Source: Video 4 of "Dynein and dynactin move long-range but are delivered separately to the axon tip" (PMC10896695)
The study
The authors differentiate human stem cells into excitatory cortical neurons (iNeurons) by inducing NGN2, tag dynein and its partner proteins at their own genes, and image them live in axons at close to single-molecule level.

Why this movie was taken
It looks at dynactin, the cofactor of the motor dynein. The ARP11 subunit carries a HaloTag (Halo-ACTR10, homozygous, from human iPSCs). Neurons, 21-23 days after induction, grow in a microfluidic device whose grooves (500 µm) separate the axon ends from cell bodies and dendrites. The HaloTag dye JFX 554 (200 nM) was added only to the axonal compartment; imaging was at the other end, near the somatodendritic compartment. The single channel, shown in an orange colour scale, reports dye-labelled dynactin. HILO illumination, 100× objective, 30 ms exposure, 2 frames per second; 241 frames, so about 2 min. Scale bar 10 µm. There is no printed clock, and which side of the frame faces the cell bodies is not stated.

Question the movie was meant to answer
Is labelled dynactin seen in this part of the axon, and if so, how does it behave over time?

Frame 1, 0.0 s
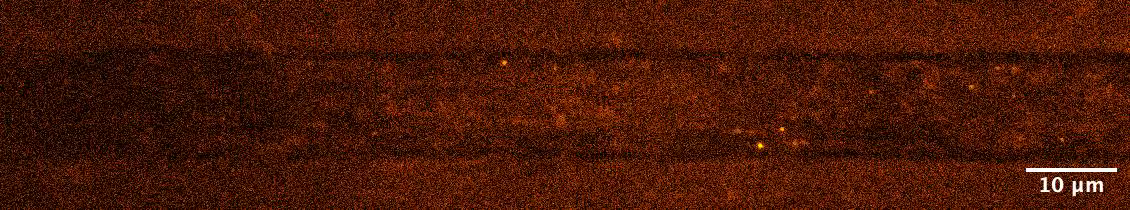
The groove holds axons from human NGN2-induced cortical neurons, near the end where they leave the cell bodies and dendrites. In axons, microtubules point their plus ends outward, so dynein, which walks toward minus ends, carries endosomes, lysosomes, autophagosomes and signals back to the soma. Human dynein alone is poorly processive. It needs dynactin and a cargo adaptor to form a moving complex. Dynactin is built on a short actin-like filament of ARP1, and the tagged ARP11 sits in its pointed-end complex, one copy per dynactin, so each Halo dye should mark one complex.

The dye was given only to the distal axons. Provided it did not leak along the groove, any labelled dynactin here was tagged far away and came back up the axon. The movie therefore asks whether dynactin can stay with its transport machinery over hundreds of micrometres or is swapped out along the way.

At this moment labelled dynactin is sparse: a few compact spots lie inside the groove, two or three clearly bright and several faint. The brighter ones probably carry several dynactins on one cargo, though trapped dye is possible. The diffuse haze also lies outside the groove, so much of it is probably background. One frame cannot show which spots are moving.

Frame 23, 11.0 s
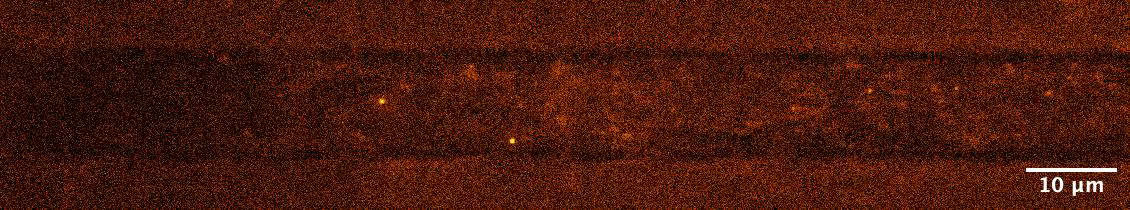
Labelled dynactin behaves in several ways here: some is carried along the axon, some creeps, and some is held in place. The clearest run is in an axon along one edge of the groove, where a bright spot moves about 5 µm in the last 2 s, or roughly 2.5 µm/s. It is probably the bright spot seen nearby at the start: dimmer spots lie along the same path in between, which gives about 27 µm at the same mean speed, so its fading probably reflects lost focus. Such fast, directed travel fits dynein-driven transport much better than diffusion. If it is retrograde, the cell bodies lie toward the dark end of the groove. Along the opposite edge, another spot runs about 4 µm the same way in the first 3.5 s.

A second bright spot, in an axon nearer the middle of the groove, appears by 3.5 s and then shifts back and forth by about 1 µm without progress. It is probably a paused cargo, tethered or pulled by opposing motors. A fainter spot further behind stays fixed throughout, so it could be docked dynactin or trapped dye. Further back still, a faint spot creeps about 3 µm the opposite way by 11 s.

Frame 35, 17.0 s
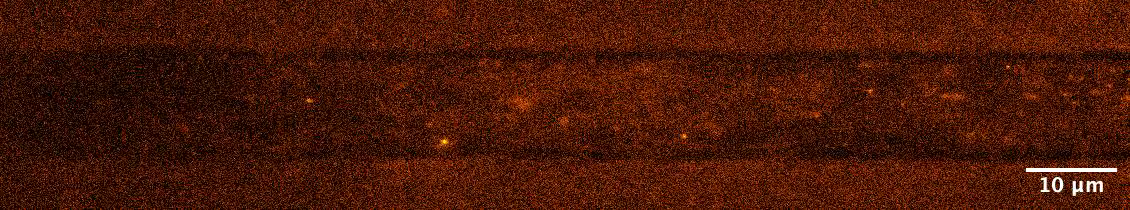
The paused dynactin in the mid-groove axon goes back to sustained transport, so its earlier jiggling was a pause and not trapped dye. It creeps for about a second, then travels about 8 µm by 17 s, averaging 1.3 µm/s. The edge-axon spot keeps the same heading but slows from its earlier sprint to about 1.2 µm/s on average, nearly stalling around 13 s and speeding up again to about 2 µm/s at the end.

Such speed changes without reversal probably reflect the number of engaged dyneins, obstacles or opposing kinesin. The edge spot blurs and dims at 14–16 s, then brightens again, so it probably left focus and did not lose dynactin. Both large runs point the same way, which strengthens but does not prove the retrograde reading.

The fainter fixed spot behind them still does not move. Another spot appears by 16 s in an axon near the same edge and barely shifts over the next second.

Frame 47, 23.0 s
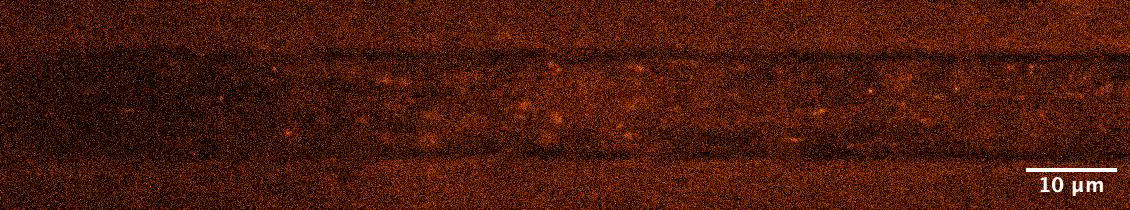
The edge-axon dynactin makes its longest, fastest run so far: a spot can be followed each second for about 17 µm, averaging 2.9 µm/s without stopping or reversing. That strongly favours motor transport and shows the earlier slowing was temporary, probably an obstacle or opposing kinesin that the cargo got past. The spot is dimmer after 17 s, which could be focus, bleaching or lost dynactin; the movie cannot separate these.

The mid-groove dynactin probably keeps the same heading, but its faint signal is lost around 19–20 s. If it is the same spot, it covers about 9 µm by 21 s, then slows to roughly 0.6 µm/s. Cargoes thus change speed independently, so local conditions or motor engagement probably set the pace.

The fixed spot behind them still does not move, so docked dynactin and trapped dye both remain possible. The spot that appeared near the edge at 16 s can no longer be followed with confidence.

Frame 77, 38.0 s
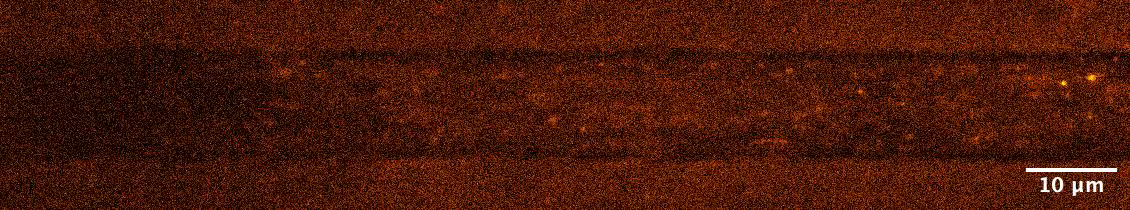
Labelled dynactin moves in both directions in this interval, though the earlier heading still dominates. The edge-axon cargo can be followed without a break: it covers about 10 µm between 25.5 and 33 s, at roughly 1.4, 0.9 and 1.5 µm/s, then speeds to about 3 µm/s and fades into the dark end by 35.5 s, through exit, defocus or bleaching.

Along the same edge, a compact spot runs the other way. It appears at 25.5 s and covers about 20 µm by 30 s at 4.5 µm/s in even steps, dimming briefly on the way, then slows below 1 µm/s. Its direction and speed suggest a kinesin, so some dynactin probably rides on a cargo moving outward.

More dynactin arrives from the far side. One bright spot runs about 2 µm/s until 33 s, stops close to a faint spot already held there, and dims. Two others enter at about 33.5 and 36 s and are both present at 38 s, the first at about 1.9 µm/s. Their brightness suggests several labelled dynactins per cargo.

The long-fixed spot steps about 1 µm forward by 28 s, then holds, which favours tethered dynactin over dye stuck to the chamber.

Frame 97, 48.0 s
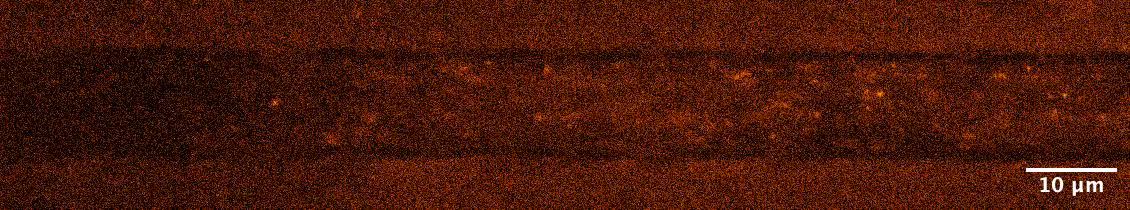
Two cargoes carrying labelled dynactin now run side by side toward the dark end of the groove, and neither stops or reverses. The brighter one starts about 3 µm behind, covers roughly 23 µm in 10 s (2.3 µm/s, up to about 3 µm/s near the end), and has just passed the dimmer one, which averages about 1.9 µm/s. Their paths converge, then separate to about 3 µm apart, so they probably travel in different, crossing axons, each at its own pace. This extends the shared heading expected of dynein-driven retrograde transport. The brighter cargo's persistent brightness suggests that several dynactins stay with it over this distance.

The spot that has been held in place since the start lies on the brighter cargo's path. As the cargo closes in, at 46-47 s, that spot slides back almost 2 µm to meet it, then turns and drifts forward again. It is therefore probably tethered dynactin in the same axon, not trapped dye.

Near the dark end, a spot creeps almost 2 µm backward from 45.5 s and comes to rest by about 48 s, so this dynactin arrived against the main flow, perhaps on a kinesin-driven cargo that then docked.

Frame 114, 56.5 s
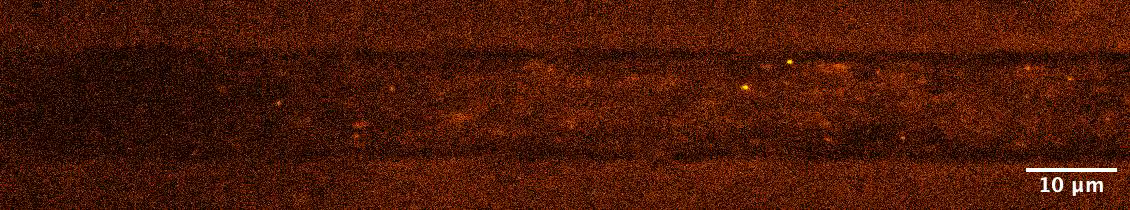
The brighter cargo from the last interval holds its dynactin through a slowdown and keeps its heading, advancing another 15 µm. It averages 1.7 µm/s: about 2 at first, 1.1-1.5 between 49.5 and 53.5 s, then back above 2. The slowing begins as it draws level with the tethered spot on its path, which is left behind, so a crowded stretch of axon may have been the brake. It has carried bright dynactin for nearly 40 µm since 38 s, as expected if dynactin rides stably with its cargo.

A second cargo becomes visible by 51.5 s in an axon along the groove edge and runs the same way at about 2.1 µm/s. It is probably not the earlier dimmer partner, which had already moved ahead of that point by 49.5 s before it faded. Its sudden brightening probably reflects focus, because dynactin recruitment would be unlikely to be so abrupt.

The spot near the dark end stays put for all 8.5 s. Because it had crept into place, it is more likely docked dynactin than trapped dye. Near the opposite edge, another spot advances about 5 µm overall in the shared heading, with backward slips of about 1 µm, which fits opposing motors or a loose tether.

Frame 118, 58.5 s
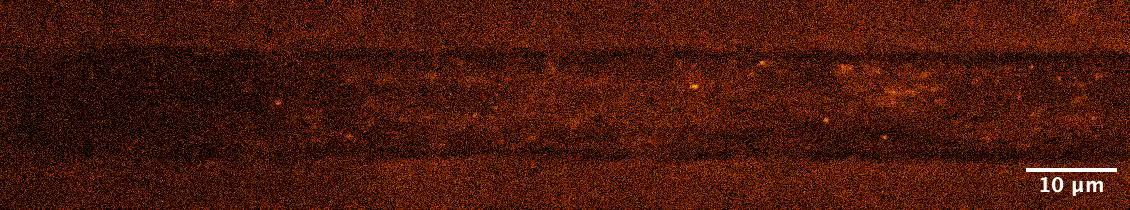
Three cargoes carry labelled dynactin toward the dark end at once, each in a different part of the groove and at its own pace. The brightest is the fastest: it moves about 5.5 µm in 2 s, averaging 2.8 µm/s. It never stops and ends with its longest step. If it is the same spot throughout, it has kept its dynactin for roughly 45 µm since 38 s.

The edge-axon cargo covers only about 3 µm and drops from nearly 2 to about 1 µm/s, so it falls further behind. Because its neighbour is speeding up, the brake is probably local, such as an obstacle, opposing kinesin or fewer engaged dyneins.

Near the opposite edge, a third spot advances in small, even steps at about 1 µm/s. It may be the one that was shifting back and forth; if so, it has escaped its tether or tug-of-war.

The spot near the dark end still does not move. Another appears mid-groove at 58.5 s but cannot be linked securely to earlier faint signal.

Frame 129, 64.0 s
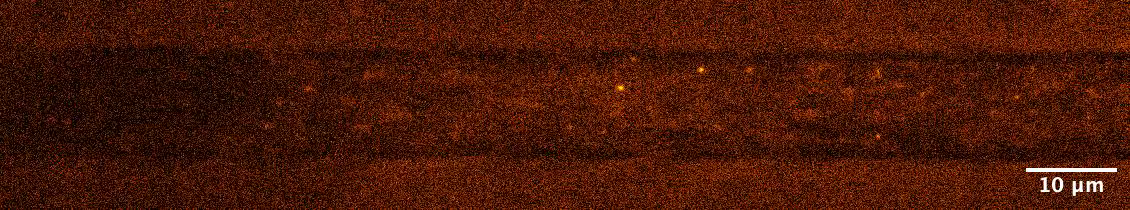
Labelled dynactin keeps its heading even when its carrier nearly stalls, and local conditions again set each cargo's pace. The brightest cargo slows from about 3 to under 1 µm/s, hardly moves between 62 and 63 s, then resumes at about 2.5 µm/s. It dims and blurs during the stall but recovers, so it probably did not lose dynactin. If it is the same cargo, it has kept dynactin for over 50 µm since 38 s.

The edge-axon cargo does the opposite: it speeds up to about 2 µm/s while its neighbour stalls, then slows. Another cargo closes on it from behind along the same edge, averaging about 2 µm/s, and a fainter one ahead appears to run similarly.

The spot near the opposite edge creeps about 2 µm forward, then steps back about 1 µm, so my suggestion that it had escaped a tether or tug-of-war now looks doubtful. The stationary spot near the dark end stays in place through 63 s and is very faint at 64 s; one frame cannot separate bleaching, defocus or release.

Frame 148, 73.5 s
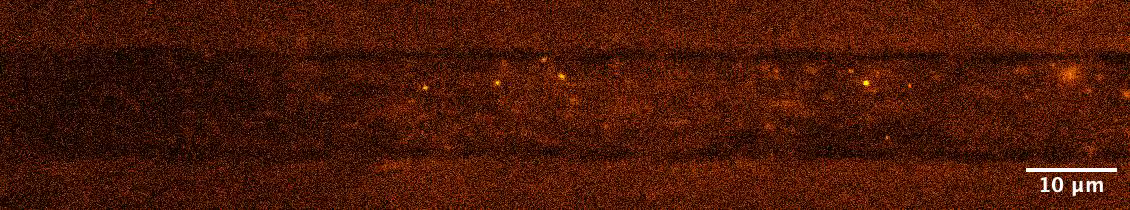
Most dynactin keeps the earlier heading, but one docked spot now leaves the other way. The spot near the dark end, bright again and still in place at 66.5 s, disappears exactly as a spot of similar brightness starts backward along the same line. That spot covers about 13 µm by 69.5 s at 4.3 µm/s in even steps, with a short dim spell. This fits docked dynactin carried off by a kinesin, and rules out trapped dye if the two spots are the same.

The brightest cargo covers about 21 µm (2.2 µm/s on average) in the shared heading, speeding to about 3.5 µm/s before slowing below 1 µm/s by 73.5 s. It has carried dynactin for over 70 µm since 38 s. The edge-axon cargo averages 1.6 µm/s, and a neighbour closer to the wall about 1 µm/s before almost stopping.

Two more cargoes arrive from the far side at 69 s and run about 1 µm apart at 2-3 µm/s. One brightens as the other dims near their passing point, so they may be in separate axons and changing focus, or the brighter may have switched tracks.

Toward the opposite edge, one spot only wavers by about 1-2 µm, as a tethered cargo would. The broad glow at the far end at 73.5 s could be an out-of-focus cargo.

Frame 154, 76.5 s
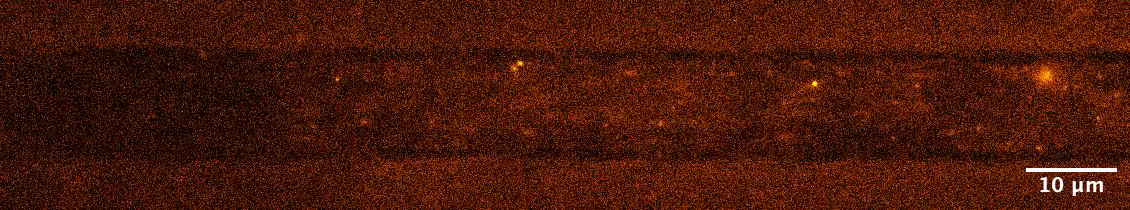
Labelled dynactin keeps flowing the same way, with each carrier at its own pace. The leading cargo covers nearly 10 µm at about 3.3 µm/s without pausing, then dims at 76.5 s. The bright cargo far behind it barely moves for half a second, then resumes, averaging 1.9 µm/s. Near the groove edge, one cargo at about 1.7 µm/s catches and probably just passes a neighbour that has almost stalled. They probably run on separate tracks, though identities could have swapped when they nearly touched.

The broad glow advances steadily by about 2.7 µm (0.9 µm/s) in the shared heading. This strengthens the idea of a large or out-of-focus organelle that dynein is pulling, not static haze.

Another spot behind the leader vanishes within half a second, so bleaching, defocus and release remain possible. Two faint spots near the rear cargo creep backward by under 1 µm, more like loosely tethered dynactin than anterograde runs.

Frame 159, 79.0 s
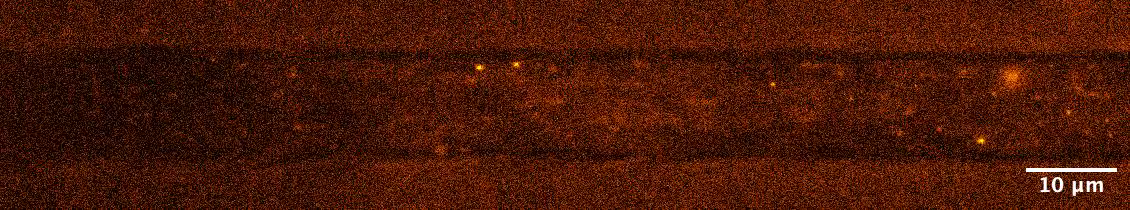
Cargoes sharing one groove now show different transport states at once. Near the groove edge, the pair resolves: one dynactin-carrying cargo pulls ahead by about 4 µm at 1.6 µm/s, while its neighbour stays put, steps back under 1 µm at 78.5 s and returns. This supports the pass proposed earlier and separate tracks; the neighbour is probably tethered or in a tug-of-war.

Toward the opposite edge, another cargo runs about 6 µm in the shared heading (2.5 µm/s, no pauses). It brightens over the first second, which could be rising into focus; such quick dynactin recruitment in mid-run seems less likely.

The broad glow speeds up to about 1.5 µm/s and keeps its shape, as expected if motors pull one large or out-of-focus organelle. The bright mid-groove cargo slows from about 2.7 to 1.5 µm/s and dims. The leader slows to roughly 1.7 µm/s, nearly disappears, then reappears brightly at 78.5 s, so bleaching does not explain that fading; defocus probably does.

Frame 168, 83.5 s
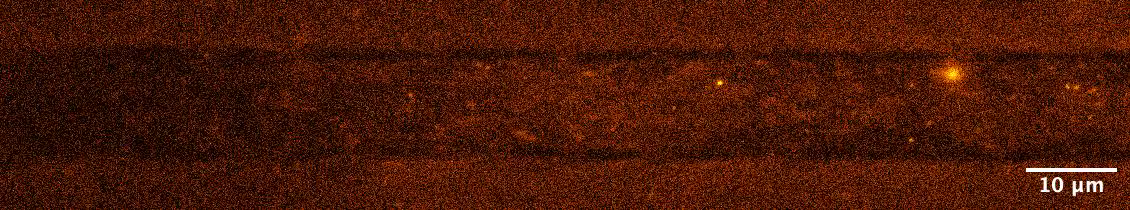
The broad dynactin-rich cargo keeps advancing in the shared heading, about 6.5 µm at 1.5 µm/s on average, with steps between roughly 0.9 and 2.2 µm/s. It dims at 80.5-81 s, then brightens markedly into a core with a wide halo. Such a reversible change probably reflects focus more than dynactin leaving and rebinding. Its breadth of 1-2 µm, against about 0.5 µm for the sharp cargoes, could come from blur alone, so it does not show that the organelle is large.

The cargo near the opposite edge covers nearly 8 µm at about 1.7 µm/s, dimming at the end, while the mid-groove cargo holds a steadier 1.3 µm/s. The pair at the other edge still behaves differently: one advances about 3 µm by 81 s while its neighbour moves less than 1 µm; by 82 s I can no longer follow them securely.

A faint spot ahead of the broad cargo stays put, so it is probably docked dynactin or trapped dye. Compact spots at 82 and 83 s are too far apart (16 µm) to be one motor-driven cargo.

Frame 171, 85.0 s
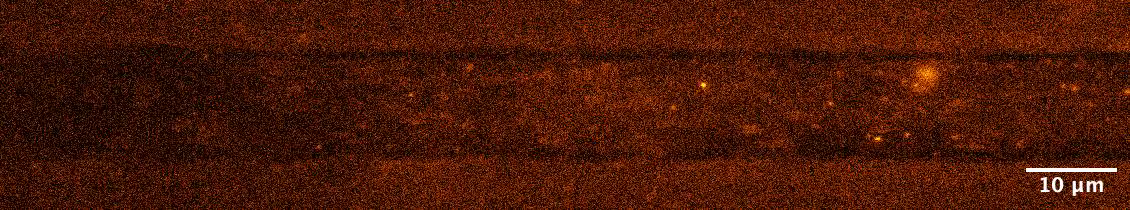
Dynein-type transport keeps carrying dynactin in the shared heading, and two cargoes near the opposite groove edge show again that each sets its own pace. The leader is the cargo already running there, still visible after its dimming; it covers about 3.7 µm (2.4 µm/s, no stops). A second cargo comes up behind and slows from about 1.3 to 0.6 µm/s after 84 s, so their gap doubles to just over 3 µm. Each brightens or dims in turn without breaking its path, so focus or dye blinking is likelier than dynactin leaving and rebinding within half a second.

The large cargo advances steadily, about 2.9 µm at nearly 2 µm/s, as its core fades into a broad glow. Unchanged motion during that fading favours defocus, so its apparent breadth is weak evidence for a large organelle. It now reaches the faint spot that has stayed put ahead of it, which shows against its front at 85 s.

The mid-groove cargo averages 1.2 µm/s with a brief near-stall around 84.5 s. Two faint spots far behind and one far ahead hold position, consistent with docked dynactin or trapped dye.

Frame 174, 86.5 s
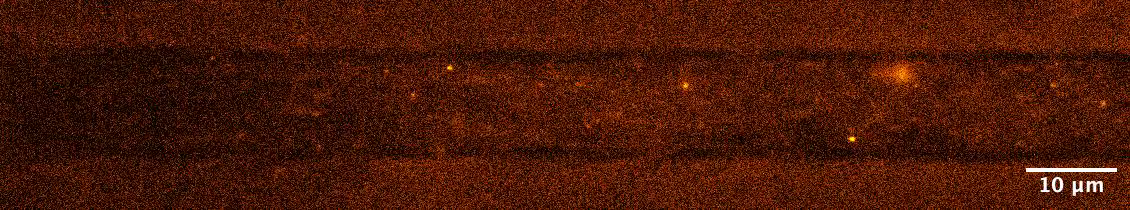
Dynactin-carrying cargoes keep their shared heading, and the large one now passes a fixed spot. It advances about 2.7 µm at 1.8 µm/s, while the compact spot that lay at its front at 85 s stays in place and is behind its centre by 86.5 s. That spot still looks like docked dynactin or trapped dye. The large cargo does not slow as it passes, so the two are probably in separate axons or on different tracks.

The leader near the opposite edge holds 2.3 µm/s, then drops below 1 µm/s in the last half-second without dimming, so it slows with its dynactin still attached. Its follower is lost from view. The mid-groove cargo goes the other way, rising from about 1.1 to 1.8 µm/s. Far ahead, an edge cargo sharpens while moving steadily at 1.4 µm/s, probably by entering focus.

Several faint spots between them hold position, and some drop out of view; blinking, defocus, bleaching or release could explain this.

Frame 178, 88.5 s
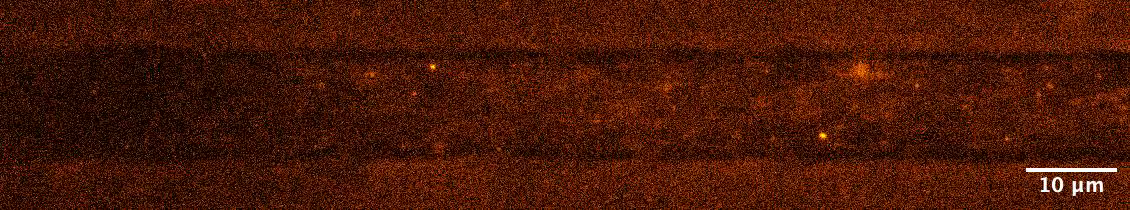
Dynein-type transport keeps four dynactin-carrying cargoes on the shared heading, each at its own pace, while a dim one runs against them. The large cargo is now the fastest, at about 2.4 µm/s before easing to 1.7, and it dims gradually without stopping. The compact cargo near the opposite edge recovers from its slowdown: it takes steps of about 2.2, 1.0, 1.2 and 2.0 µm/s at nearly constant brightness, so its dynactin stays on through these speed changes. The leading edge cargo slows to a steady 0.9 µm/s.

The mid-groove cargo drops to about 1 µm/s and spreads into a faint blur, which fits defocus better than dynactin release. The spot passed by the large cargo still holds position, supporting docked dynactin or trapped dye.

Well behind the compact cargo, a faint spot advances at roughly 1.4 µm/s from 87.5 s. Behind the large cargo, a dim spot runs the opposite way from 87 s, covering about 4-5 µm by 88.5 s at 3-4 µm/s in regular steps, probably driven by a kinesin.

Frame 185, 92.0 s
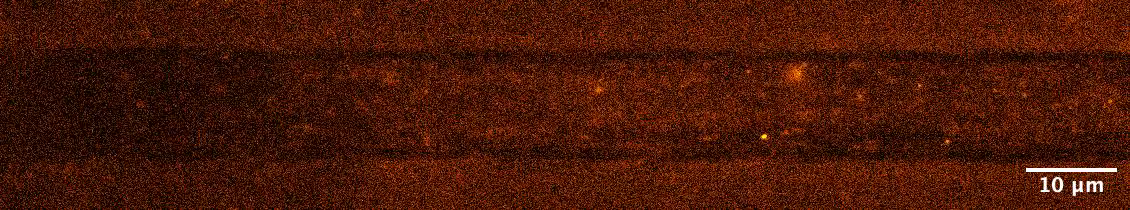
Dynein-type transport keeps dynactin on several cargoes in the shared heading, and the follower I flagged at 87.5 s now proves a clear runner. It covers about 6.5 µm in even steps near 1.9 µm/s, without pausing. The brighter compact cargo about 20 µm ahead averages nearly the same speed but runs unevenly, starting near 3 µm/s, dropping to 1.2 around 90-91 s and recovering to 1.7, with its dynactin signal steady. A dim carrier can therefore run as well as a bright one, so dynactin number alone probably does not set speed.

The dim reverse runner continues away from the dark end, about 16 µm in this interval at 4 µm/s or slightly more, faster than any forward cargo here. This is probably dynactin riding on a kinesin-driven cargo, so dynactin presence does not by itself fix direction.

The mid-groove cargo recovers from about 1 µm/s to 2.2 on average, and sharpens, supporting defocus for its earlier blur. The large cargo averages 2 µm/s and dims at 91 s, then brightens again. The leading edge cargo holds about 1.2 µm/s until it fades after 91 s.

The spot passed by the large cargo still holds position.

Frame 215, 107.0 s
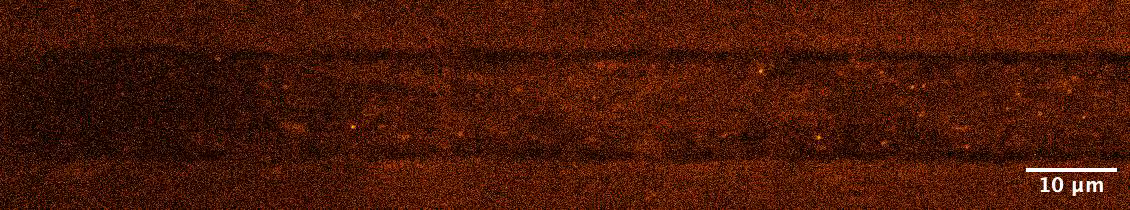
Dynactin stays with its carriers through both acceleration and arrest. The bright compact cargo, near the opposite groove edge, speeds up from about 1 to nearly 3 µm/s, covering about 27 µm by 104.5 s. It nearly disappears at 106-106.5 s, then reappears faintly on the same path by 107 s at about 2 µm/s, so the dip is probably focus. The mid-groove cargo covers a similar distance by 104.5 s at 1.7-3 µm/s.

The large cargo keeps its heading, dropping from nearly 2 to about 1 µm/s after 102 s, and is faint but still on its path at 107 s. The leading edge cargo reappears after fading and continues below 1 µm/s to 98.5 s.

The dim follower, a steady runner earlier, slows to 1.0-1.3 µm/s, stops at about 102.5 s, then slips back almost 1 µm by 107 s with its dynactin still clearly visible. The motor complex can thus probably stall without dissolving, through an obstacle, tether or opposing kinesin. The slight backward slip fits a tether or an opposing motor.

The spot passed by the large cargo still holds position.

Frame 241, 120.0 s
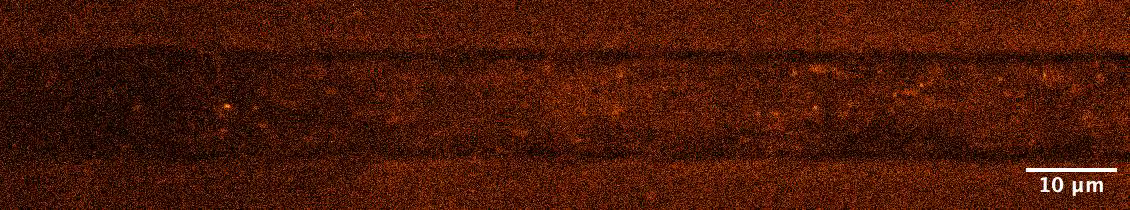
Dynein-type transport still carries dynactin in the shared heading as the movie ends. The compact cargo, followed without loss of identity since 77.5 s, nearly stalls at 109-110.5 s, then runs on, covering about 21 µm from 109 to 120 s; its whole path is about 86 µm. Around 115.5-118 s it probably overtakes a dimmer cargo. Ahead of it, the mid-groove cargo covers about 15 µm to 118 s and has now carried dynactin for nearly 100 µm since 68.5 s.

The large cargo advances about 16 µm along its edge by 118 s. At 113-115 s it sharpens into a spot about 0.5 µm across, no wider than the other cargoes, then blurs again while still moving. Its earlier breadth was therefore mostly defocus, not a large organelle.

The stalled follower holds position to about 115 s, then fades; bleaching, defocus or release could explain that.

Labelled dynactin therefore reaches this proximal axon and mostly travels processively one way. If dye did not leak, some dynactin stayed on retrograde carriers, or rejoined them, across the groove; these tracks cannot exclude exchange farther away.

